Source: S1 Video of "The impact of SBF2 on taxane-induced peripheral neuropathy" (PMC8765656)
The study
The authors differentiate human induced pluripotent stem cells (reprogrammed from donor blood cells, or purchased) into sensory neurons (iPSC-dSN). They test how the chemotherapy drug paclitaxel affects the viability, neurite outgrowth, sodium currents and gene expression of these neurons, and whether knocking down the gene SBF2 changes those effects.

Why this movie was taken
It belongs to the first part of the study, which looks at paclitaxel alone. This is the vehicle control (in the study, 1% DMSO with no paclitaxel); a companion movie shows iPSC-dSN given 300 nM paclitaxel. No SBF2 knockdown is mentioned for this movie. It is a single-panel greyscale transmitted-light view that looks like phase contrast, with no fluorescent marker. The donor line is not stated. Treatments in this part of the study lasted 48 h, but the movie's own duration and frame interval are not stated and no clock is printed. Scale bar 1000 µm.

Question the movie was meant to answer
How do the cells, their processes and the network they form behave over time in vehicle, as a reference for the drug-treated culture?

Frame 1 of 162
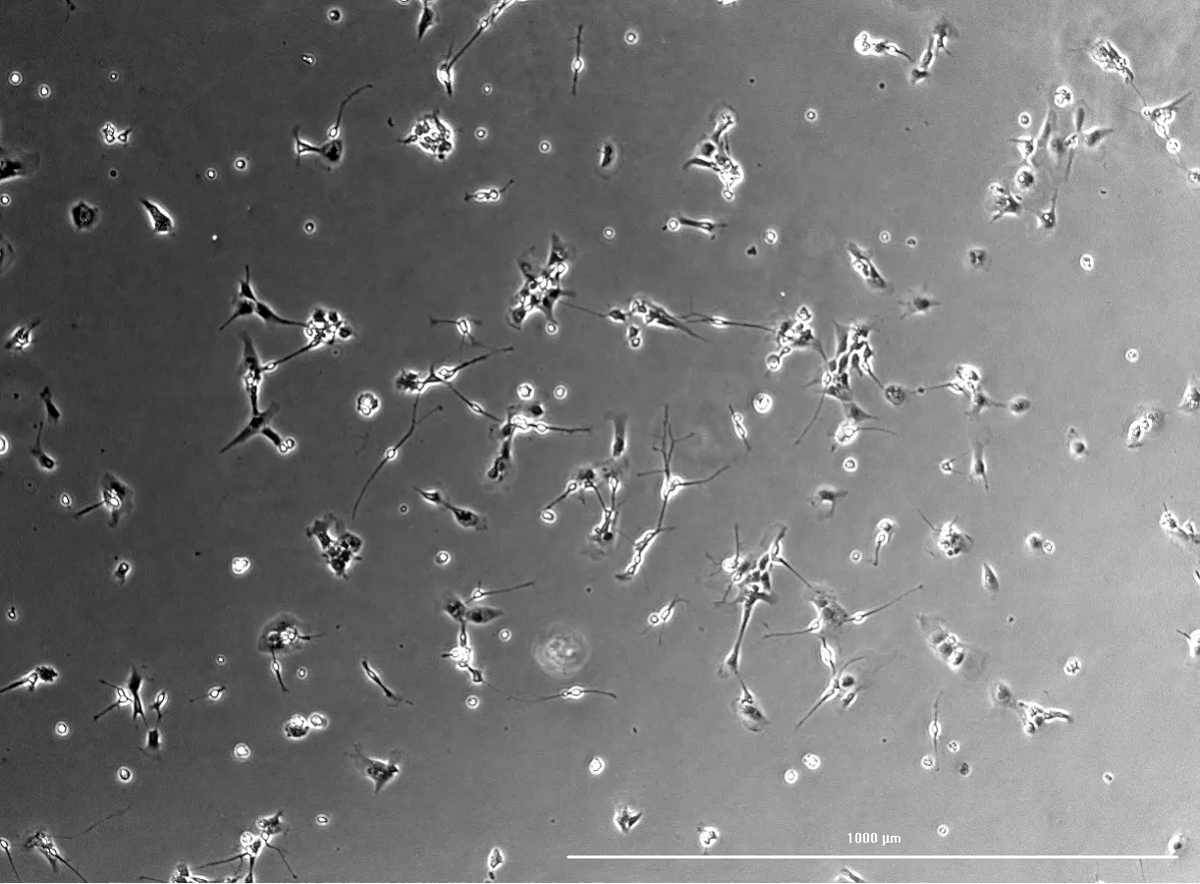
These sensory neurons, derived from human iPSCs, are early in rebuilding their processes and have formed only scattered local contacts. Somas that are small, rounded and phase-bright send out one, two or several thin neurites. One bipolar cell spans roughly 230 µm from tip to tip, and a neighbour has a branched arbor. Other cells sit in small clusters, some joined by a neurite or a short chain of cells, while most of the substrate is bare. Flatter, phase-dark spread cells lie among them; these are probably non-neuronal or incompletely differentiated, though phase contrast alone cannot assign identity. Isolated round bright bodies without processes could be unattached, dying or dead cells. The sparse, short-processed state suggests recent replating, which the background does not state.

In neurons generally, growth cones explore using actin, while microtubules extend behind them, consolidate the neurite and carry motor-driven cargo between soma and tip. Paclitaxel binds and over-stabilises microtubules, so in a non-dividing neuron it threatens outgrowth and transport, a likely route to peripheral neuropathy. This culture receives vehicle only, so it should show how far neurites extend, how cells move and cluster, and whether links persist without drug. A single frame cannot yet show which processes are growing or retracting.

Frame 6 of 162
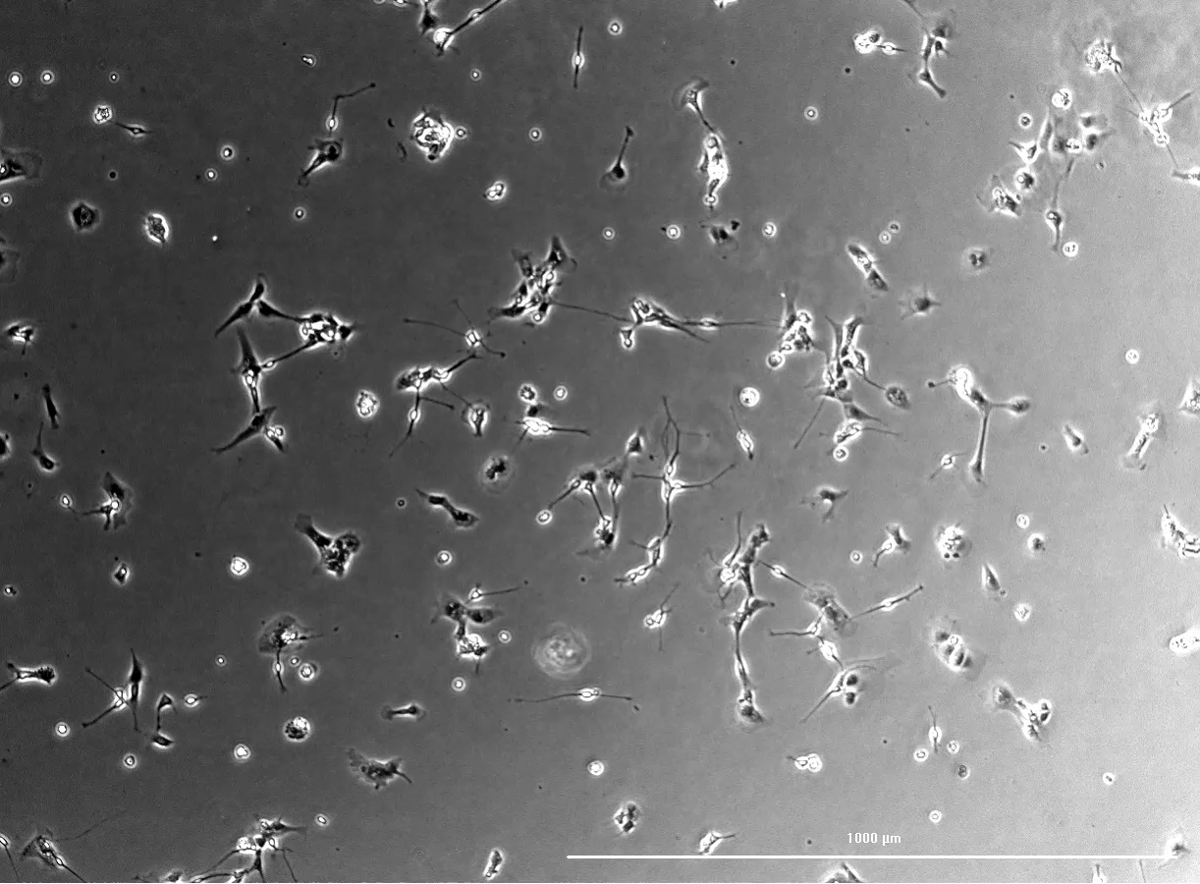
The culture is remodelling its contacts from one image to the next: neurites extend and retract, and whole cells move, so there is no net spread of the network yet. The bipolar cell of about 230 µm draws in its long process and its soma moves up to the neighbouring cluster. The chain beyond that cluster breaks apart, leaving a compact cell with no link to the next group. Meanwhile a nearby small bipolar neuron lengthens its processes to about 170 µm tip to tip.

A phase-dark spread cell near the right-hand clusters first fans toward the group above, then is tethered to it by a straight, taut strand. Such a strand could be a new process or a cell stretched between two adhesions. Other dark cells elongate or shorten, which fits motile, probably non-neuronal cells.

The branched arbor and the central cluster-to-cluster links persist, suggesting better anchorage there. Reversible growth like this probably reflects actin-driven exploration and dynamic microtubules, the turnover paclitaxel would suppress.

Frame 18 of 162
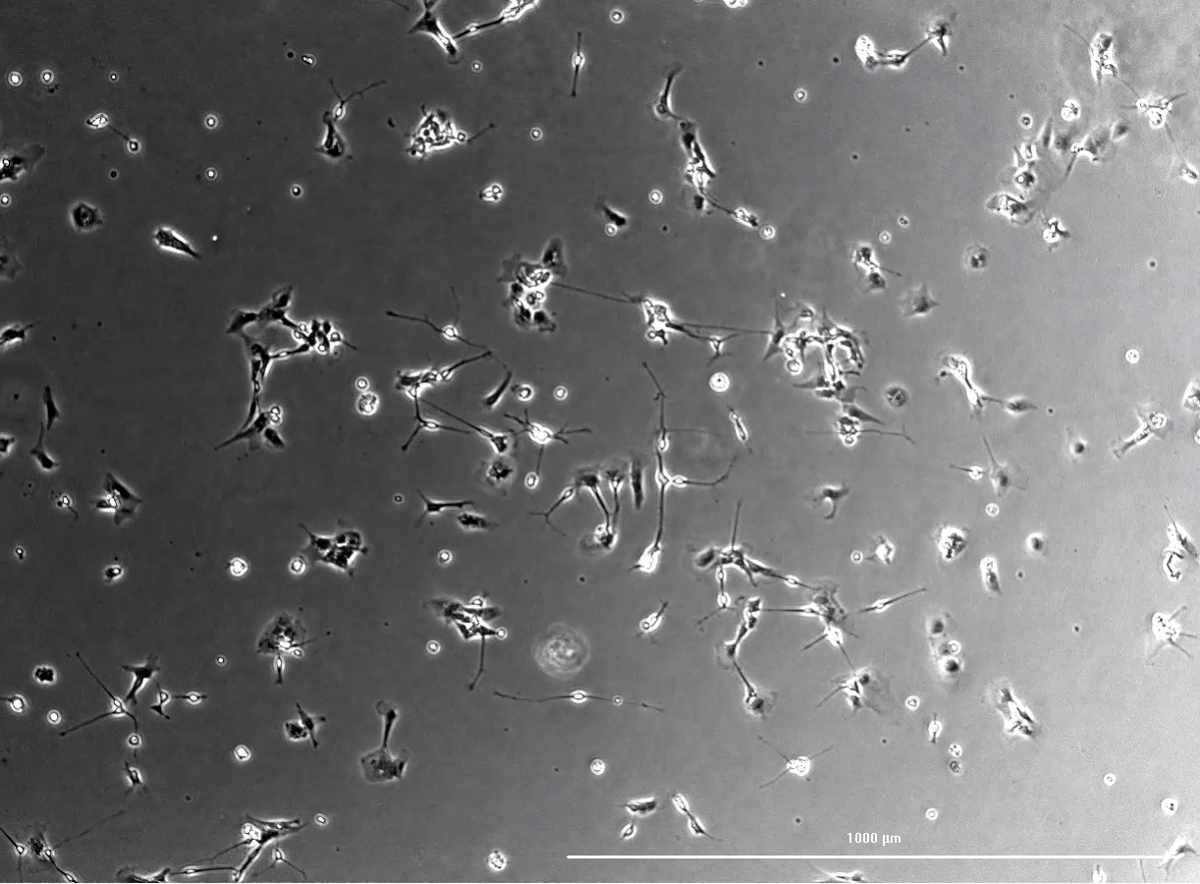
The neurons are now gaining process length overall, with somas staying put while neurites lengthen, although individual contacts still turn over. A second bipolar neuron, isolated low in the culture, extends both ends, from roughly 205 to 275 µm, around a nearly stationary soma. Another cell goes from one main process to several short ones, and a compact bright pair low in the culture gives way to a cell with radiating neurites, so some rounded cells are probably alive and still attaching.

The branched arbor contains at least two cells: one soma slides up its process away from the other while a forked neurite stays ahead of it. Neighbouring groups contract into a single clump beside the persistent cluster-to-cluster link, probably because cell adhesion and actomyosin tension outcompete substrate grip. Elsewhere the long column of cells splits, and the large three-armed cell loses its lower arm. A dark cell glides away from the arbor as a spindle, supporting a motile non-neuronal identity.

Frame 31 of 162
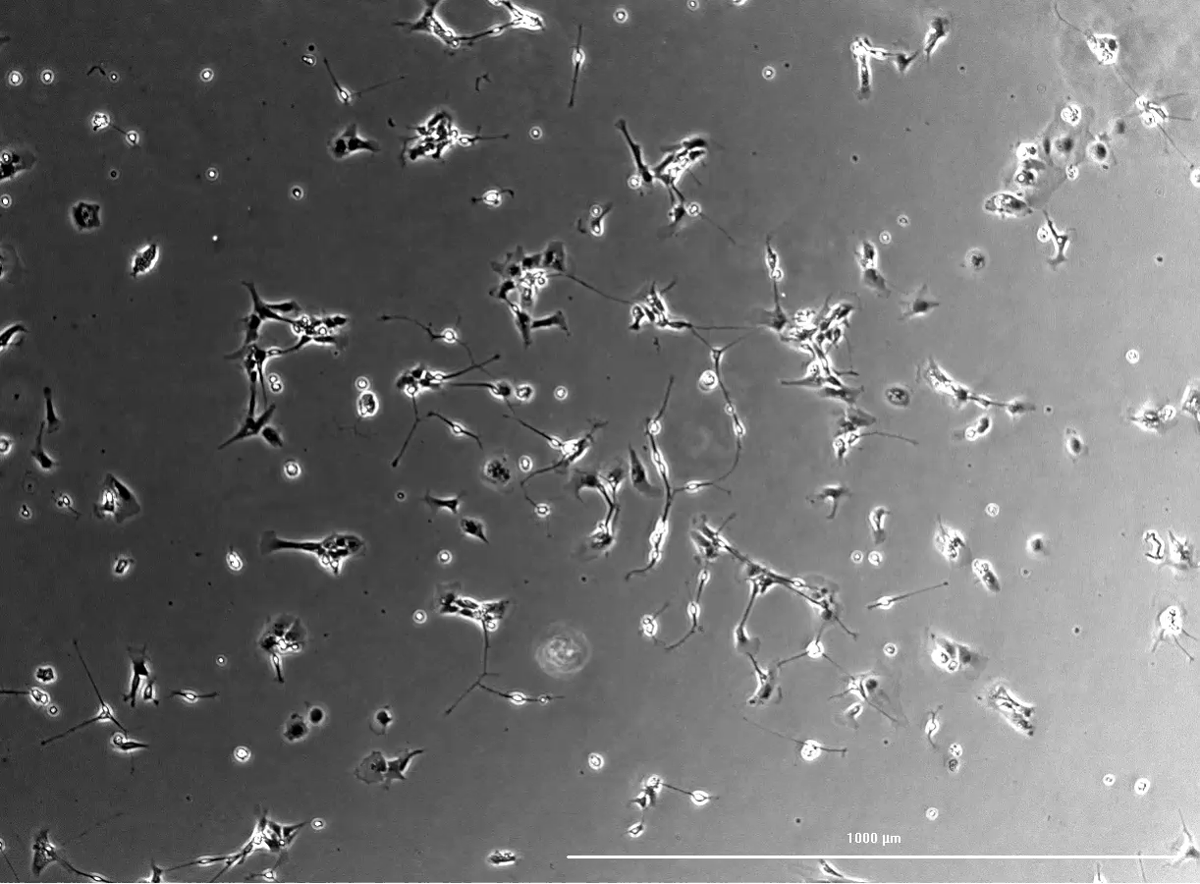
The neurons are now joining separate groups into longer chains, and they do so by moving their somas as well as extending neurites. Beside the branched arbor, a small spindle cell comes to sit in a thin strand joining the arbor's side branch to the persistent cluster-to-cluster link. The arbor's lower rounded soma stretches along the shared process, so several cells now lie in line.

The bipolar neuron low in the culture, whose growth I stressed earlier, reverses course. Its soma advances about 65 µm toward the process descending from the neighbouring cluster while the trailing neurite shortens, all before the leading tip visibly joins that process by frame 31; another 35 µm or so of advance comes with the join, leaving a span of about 130 µm. Contact therefore did not start the movement. In migrating neurons elsewhere, extension of the leading process alone raises membrane tension and triggers actomyosin-driven soma translocation (PMC11790904), which could apply here, though phase contrast shows neither.

The ring-like group at the far end of the link compacts, and the broken column regathers into a cluster. A dark spread cell parts from a neuron that keeps its neurites, so that contact was not essential to them.

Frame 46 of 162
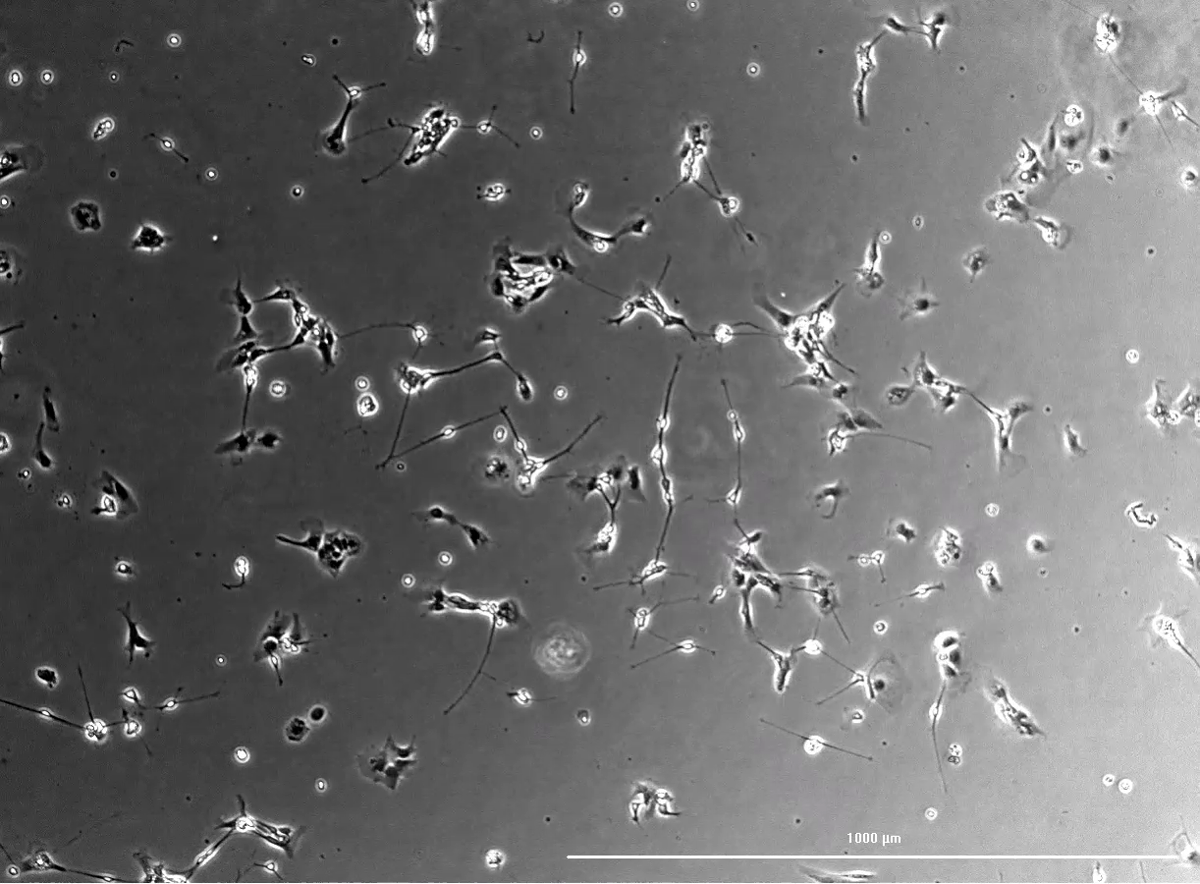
The neurons are exchanging partners, so the longer chain formed earlier proves temporary. Its spindle cell separates from both the cluster-to-cluster link and the branched arbor, then reconnects with the cell below as a straight strand reaching the lower group. The rounded cell at the old junction moves up into the link, which persists with a soma in it.

A similar exchange occurs higher up: a cell leaves the right-hand cluster, rounds, meets a neurite from the upper group and briefly bridges the two. It then loses the cluster and ends up roughly 130 µm from its starting point, tethered to the upper group. This supports contact-guided traction, in which tension moves the soma toward the better anchor, probably through actomyosin.

The bipolar neuron low in the culture loses its new contact by frame 38 as its soma backs away about 65 µm, then regains the contact and returns, so joining a partner does not commit it. Just below the left-hand cluster, a different bipolar neuron lengthens from roughly 100 to 205 µm with its soma almost still. The arbor straightens with its somas in line, suggesting tension along it. Dark spread cells leave the upper group and form their own chain.

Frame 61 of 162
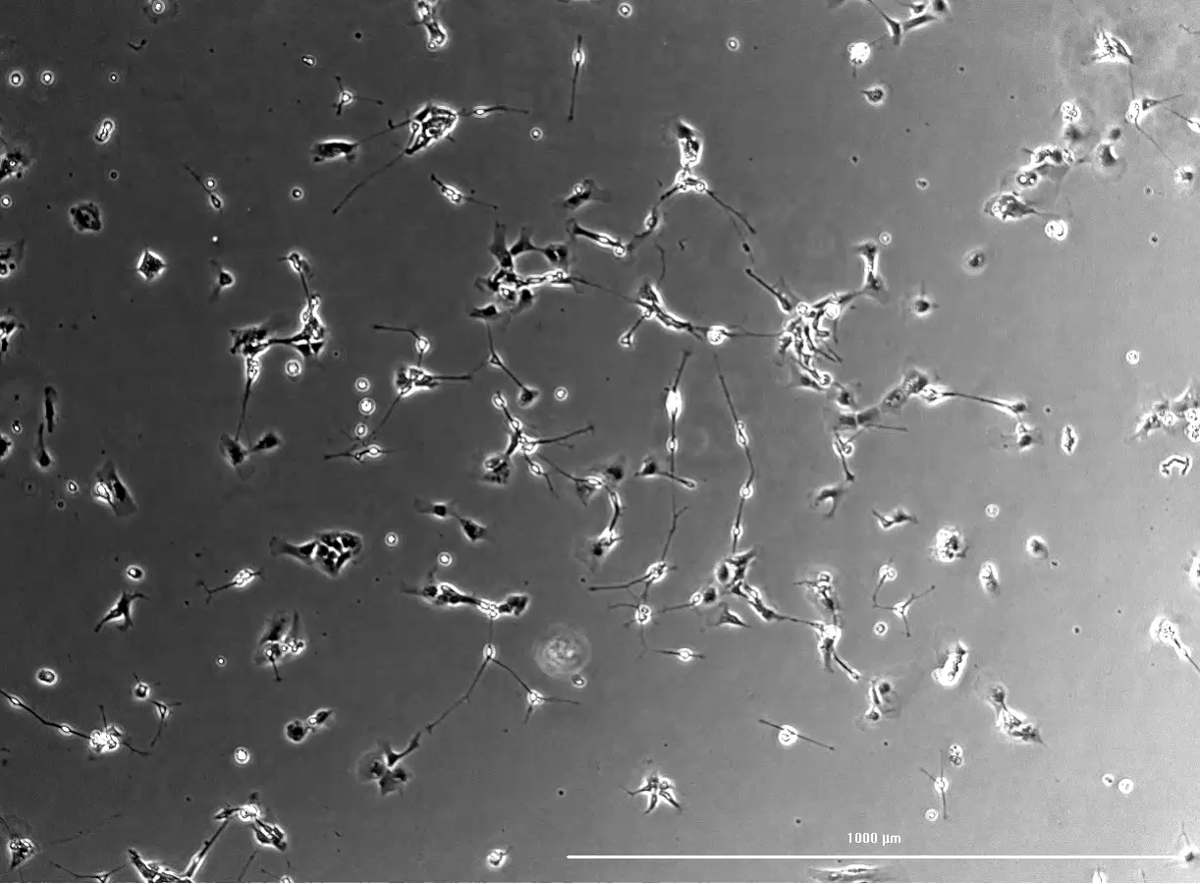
The neurons are now bridging farther between groups, while pulling out of weaker contacts. Low in the culture, a soma emerges along the long neurite below an elongated cluster; that neurite reaches a spread-cell group roughly 300 µm from the cluster, and a second process joins a nearby neuron. The chain beside the arbor likewise lengthens to a cell group below, with three somas in line.

Elsewhere the left-hand cluster loses its neurite to a neighbouring neuron, and the freed process shortens soon after. The bipolar neuron below that cluster also loses its contact with the group beside it, and its soma moves roughly 130 µm toward the opposite end, shortening its span to about 95 µm. The release and the first 60 µm or so of movement appear in the same image, so their order is not resolved; tension from the remaining anchor, probably actomyosin-driven, would explain the direction.

The arbor's upper somas bunch together, leaving a thinner strand below, and the cell tethered to the upper group is drawn into it with its neurite still extended. The persistent link still holds, so anchorage varies between contacts.

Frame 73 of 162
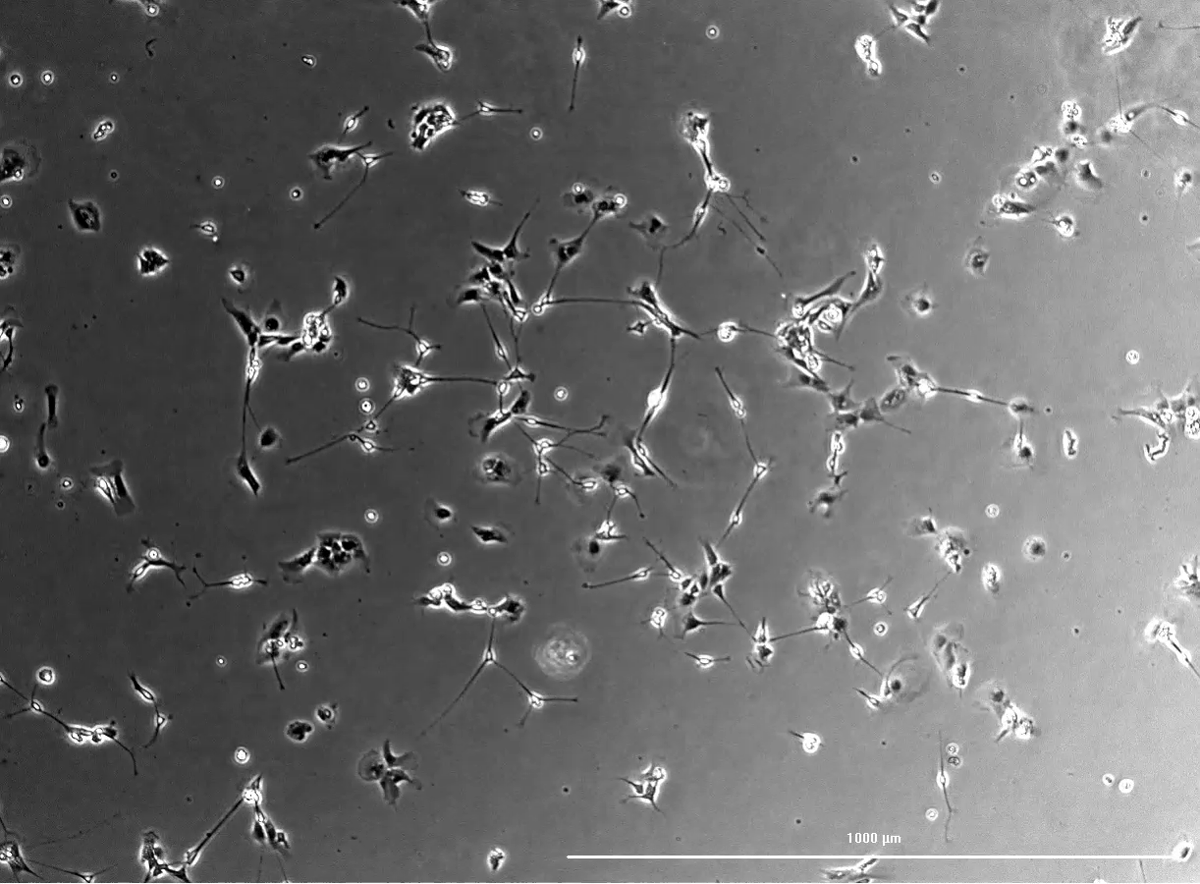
The neurons are adding cross-links between groups in the centre. The left-hand cluster lengthens a neurite from about 95 to 140 µm until it meets the descending process of the upper group. A motile dark cell then crawls down from that group and stretches beside the process, leaving two parallel strands, so probable non-neuronal cells may help build bridges.

The branched arbor loses its lower strand first, then anchors its upper end on a cell in the persistent link, which still holds. The cell chain between the upper and top groups also breaks and swings to the other end of the link. New contacts are therefore offset by losses.

Low in the culture, the spread-cell group withdraws its arm, yet the long neurite stays extended, so substrate adhesion and its microtubules probably support it without that partner. Several isolated bipolar neurons shorten, while another near the lower right lengthens to roughly 170 µm: contact may favour stability, but outgrowth does not require it.

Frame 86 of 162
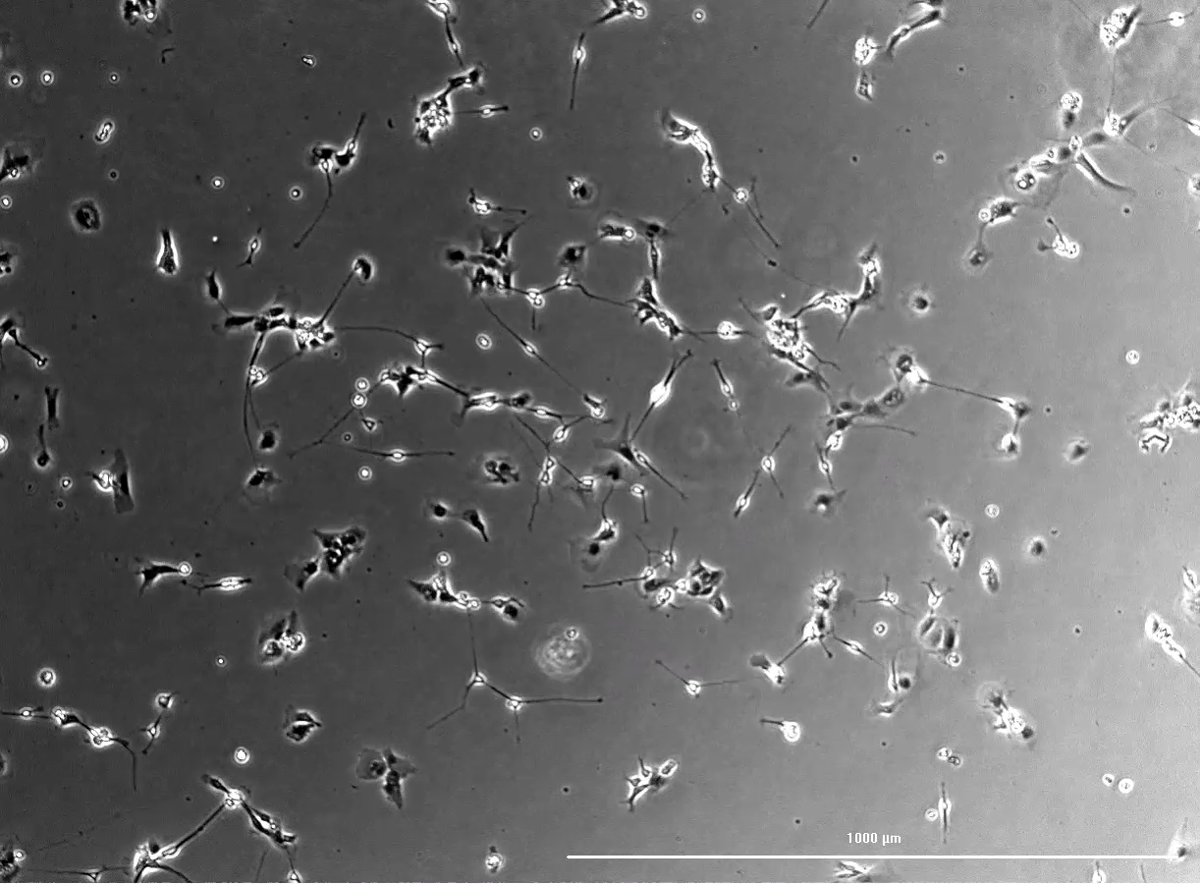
The neurons are consolidating one central route while surrendering others. Along the left-hand cluster's neurite, dark spread cells align and, with bright somas, turn a thin process into a thicker multicellular chain; this supports the idea that probable non-neuronal cells reinforce bridges. On its other side, a neuron beside that cluster lengthens a neurite from roughly 110 to 150 µm and meets the far-left group.

The arbor loses its new anchor on the persistent link early, and the three-soma chain beside it later separates from the lower group, which compacts. Several freed neurons remain elongated, so losing a partner need not cause collapse; their microtubules and substrate adhesion probably support them. A soma settles into the persistent link, putting a bend in it without breaking it.

Below the elongated cluster, two connected somas draw closer as the lower-left process shortens and the opposite one extends to about 140 µm. Growth and withdrawal thus coexist within one small chain, suggesting local control of adhesion and the cytoskeleton.

